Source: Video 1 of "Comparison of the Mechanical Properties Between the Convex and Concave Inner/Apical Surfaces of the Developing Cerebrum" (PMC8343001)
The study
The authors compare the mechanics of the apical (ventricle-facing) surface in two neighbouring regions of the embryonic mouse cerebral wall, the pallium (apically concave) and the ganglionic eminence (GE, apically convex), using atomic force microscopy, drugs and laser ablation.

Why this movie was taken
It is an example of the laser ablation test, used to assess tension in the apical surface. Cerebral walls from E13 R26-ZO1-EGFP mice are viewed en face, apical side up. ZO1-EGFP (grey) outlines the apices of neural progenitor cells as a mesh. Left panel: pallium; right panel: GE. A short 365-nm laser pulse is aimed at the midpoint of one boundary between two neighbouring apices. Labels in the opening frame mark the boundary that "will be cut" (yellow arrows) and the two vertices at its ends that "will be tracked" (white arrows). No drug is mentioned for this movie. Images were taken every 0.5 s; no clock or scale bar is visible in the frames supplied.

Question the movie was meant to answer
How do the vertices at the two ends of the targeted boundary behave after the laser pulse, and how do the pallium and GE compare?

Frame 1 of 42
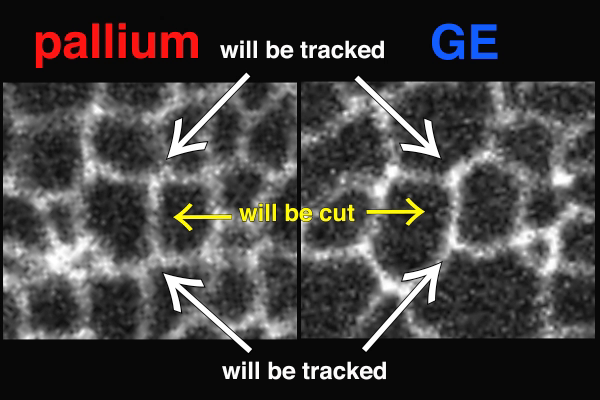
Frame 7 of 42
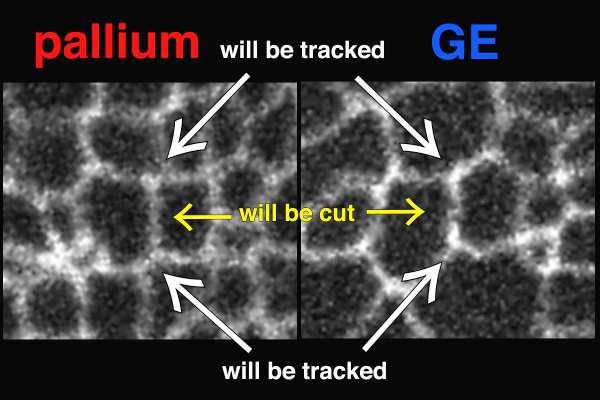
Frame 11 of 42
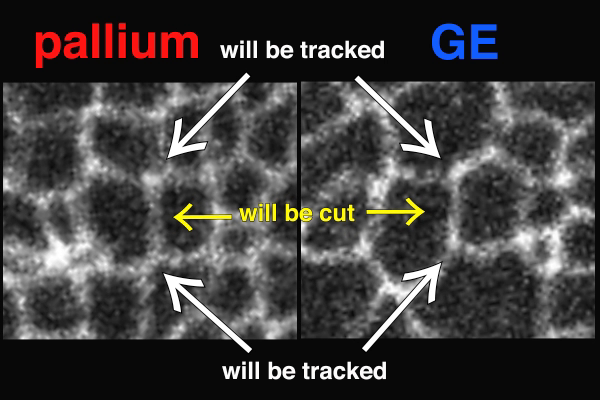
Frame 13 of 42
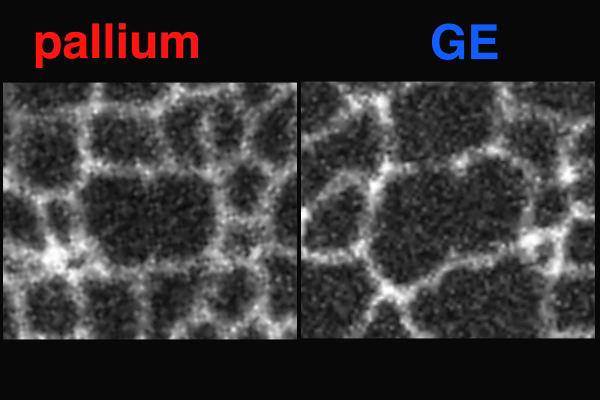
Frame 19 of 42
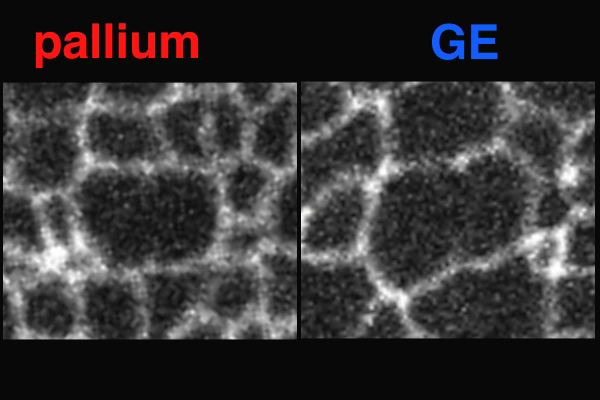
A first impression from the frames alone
The resting vertex angles seem to forecast the recoil: the GE vertex is kinked before the cut, the pallial borders run nearly straight past theirs. Before the pulse, the GE border under the lower target vertex is drawn inward into a clear kink, and it largely straightens in the first image after the cut. In the pallium, the borders crossing both target vertices are almost straight, and the mesh looks like a grid, with other junctions roughly in line with the target beyond its ends (the arrows partly hide this). By vertex force balance, a kinked three-way vertex means the target boundary pulls substantially relative to its two neighbours. A nearly straight border means a weaker pull, or one balanced by in-line junctions. Note 0 said the resting pattern cannot show how hard a boundary pulls. That holds for absolute tension, but relative tension may be readable. Part of the GE-pallium difference could therefore come from the junction geometry chosen for each cut and not from a regional property.

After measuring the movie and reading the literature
Most bent corner recoils furthest in two cuts
With only one laser cut per brain region, the one of four end corners that was most sharply bent before its cell boundary was cut also sprang back furthest, but the order of the other three was not reliable, so the movie cannot show that corner shape forecasts tension or explains the difference between the regions.

The decisive test, corner angle against recoil over many cuts in each region, cannot be run: the movie holds one cut per region and the other movie holds none. The test I could run, whether the order of the four vertices survives different sampling, came out against the claim.

Neural progenitor apices form a tense mesh. When one edge is cut, its end vertices spring apart, and their speed is read as tension. The first reader proposed that resting corner shape forecasts this.

The shape difference is partly there. One of four borders, at the GE lower vertex, is bent deeply toward the target (opening about 111 degrees, bow 22 px). GE upper bows 12 px, pallium upper 9 and pallium lower 3. So the pallial borders are shallower but not all straight, and the pallial lower angle varies from 129 to about 160 degrees with method. Pallial junctions do lie nearly in line with the target, and the arrow-free Figure 4A agrees.

GE lower also recoils furthest, in 9 of 9 sampling windows, and its border flattens. The other three vertices do not form a reliable series: bow and recoil share one order in only 4 of 9 windows. Force balance gives different relative tensions at the two ends of the same GE edge, and the pallial lower vertex, with almost no bow, still recoils about 9 px. One angle is therefore a poor gauge.

Something else is visible in both cuts. The pair of cells also widens sideways, by 13-19 px in pallium and 17-21 px in GE in label-free bands, while tissue on either side is compressed. A cruder row-width measure had missed this in pallium. In toy meshes, cutting one line never widened the pair (0 of 36); also removing the cells' own area or medial terms widened it in 27 of 36, though loss of pressure shrank it. Release of tension across both apices is my inference; laser damage, swelling or change of height is not excluded.

Nothing here shows that geometry explains the regional difference. Resolved corners elsewhere in the field are not straighter in pallium, and the paper's comparison rests on 35 and 52 edges. This example overstates the average: 1.65-fold against about 1.2-fold in the plot.

The paper reports no angles or edge-selection rule in what I read, and Figures 4, 5, 6 and 8 show none. The general principle is known from 31 cuts in fly notum. What is left is an unreplicated example and a reason to reanalyse the existing cuts.

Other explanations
1. The kink truly reports higher relative tension on the GE edge (about 20%, untested). For: GE lower is first in both measures; force inference works elsewhere, r about 0.6. Against: 1 edge per region, order not robust, ends disagree, no proportionality.
2. Junction geometry accounts for part of the paper's regional recoil difference (about 8%, untested). For: no angle or edge-selection criterion found in the text read. Against: 52 GE and 35 pallial edges; both E13 meshes look polygonal in Fig 5A (by eye); resolved vertices here show no straighter corners in pallium (median largest gap 130 deg, n=17, against 138.5, n=10). The field is tiny and four-way corners were left out.
3. Artefact of labels or tracking (under 10% for the GE lower kink; likely for the order of the other three). Labels overlap some arms, but the arrow-free Fig 4A agrees by eye. The pallial lower angle depends on method.
4. The widening is laser damage, swelling or a change in height of both apices rather than loss of medial tension: not separable here, with no medial marker, z data or sham pulse. A brief bubble alone is unlikely because the widening lasts to 7.5 s.

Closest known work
Nearest: PMC6787039 (opened). Force inference from intact-mesh geometry against recoil in 31 single-junction cuts of fly notum: Pearson 0.59, Spearman 0.63, and ratios do not match. Same idea: resting geometry partly forecasts recoil. Differs: fly, whole-field inference, many cuts. Left as new here: only an unreplicated example in mouse cerebral apices (1 kinked vertex of 4, 2 cuts).
PMC6424563 (opened): Xenopus; medial-apical actomyosin alters junction recoil and pulls perpendicular to the cut. Same: recoil reflects more than the junction itself. Differs: there the cut junction splays; here outer walls of the pair move apart.
PMC5122735 (opened): same type of cut in mouse and ferret apices; vertex separation only in the passages read.
Searches found no direct match in pallium, GE or neural tube.

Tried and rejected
Four-vertex order of bow and recoil: held in my first window, failed in 5 of 9, so dropped. Proportional angle forecast: rejected. 'Ordinary Y' for GE lower: narrowed, since it has the largest gap of 10 GE vertices. Two-cell area: unreliable for GE under the arrows (+34% in a check, +47%). Whole-cell row width disagreed with direct wall tracking (a check against). My first 'far wall' controls were too near the pair or moved with the field, so I used strain outside the pair. Template match at GE lower was weak (0.57-0.68).

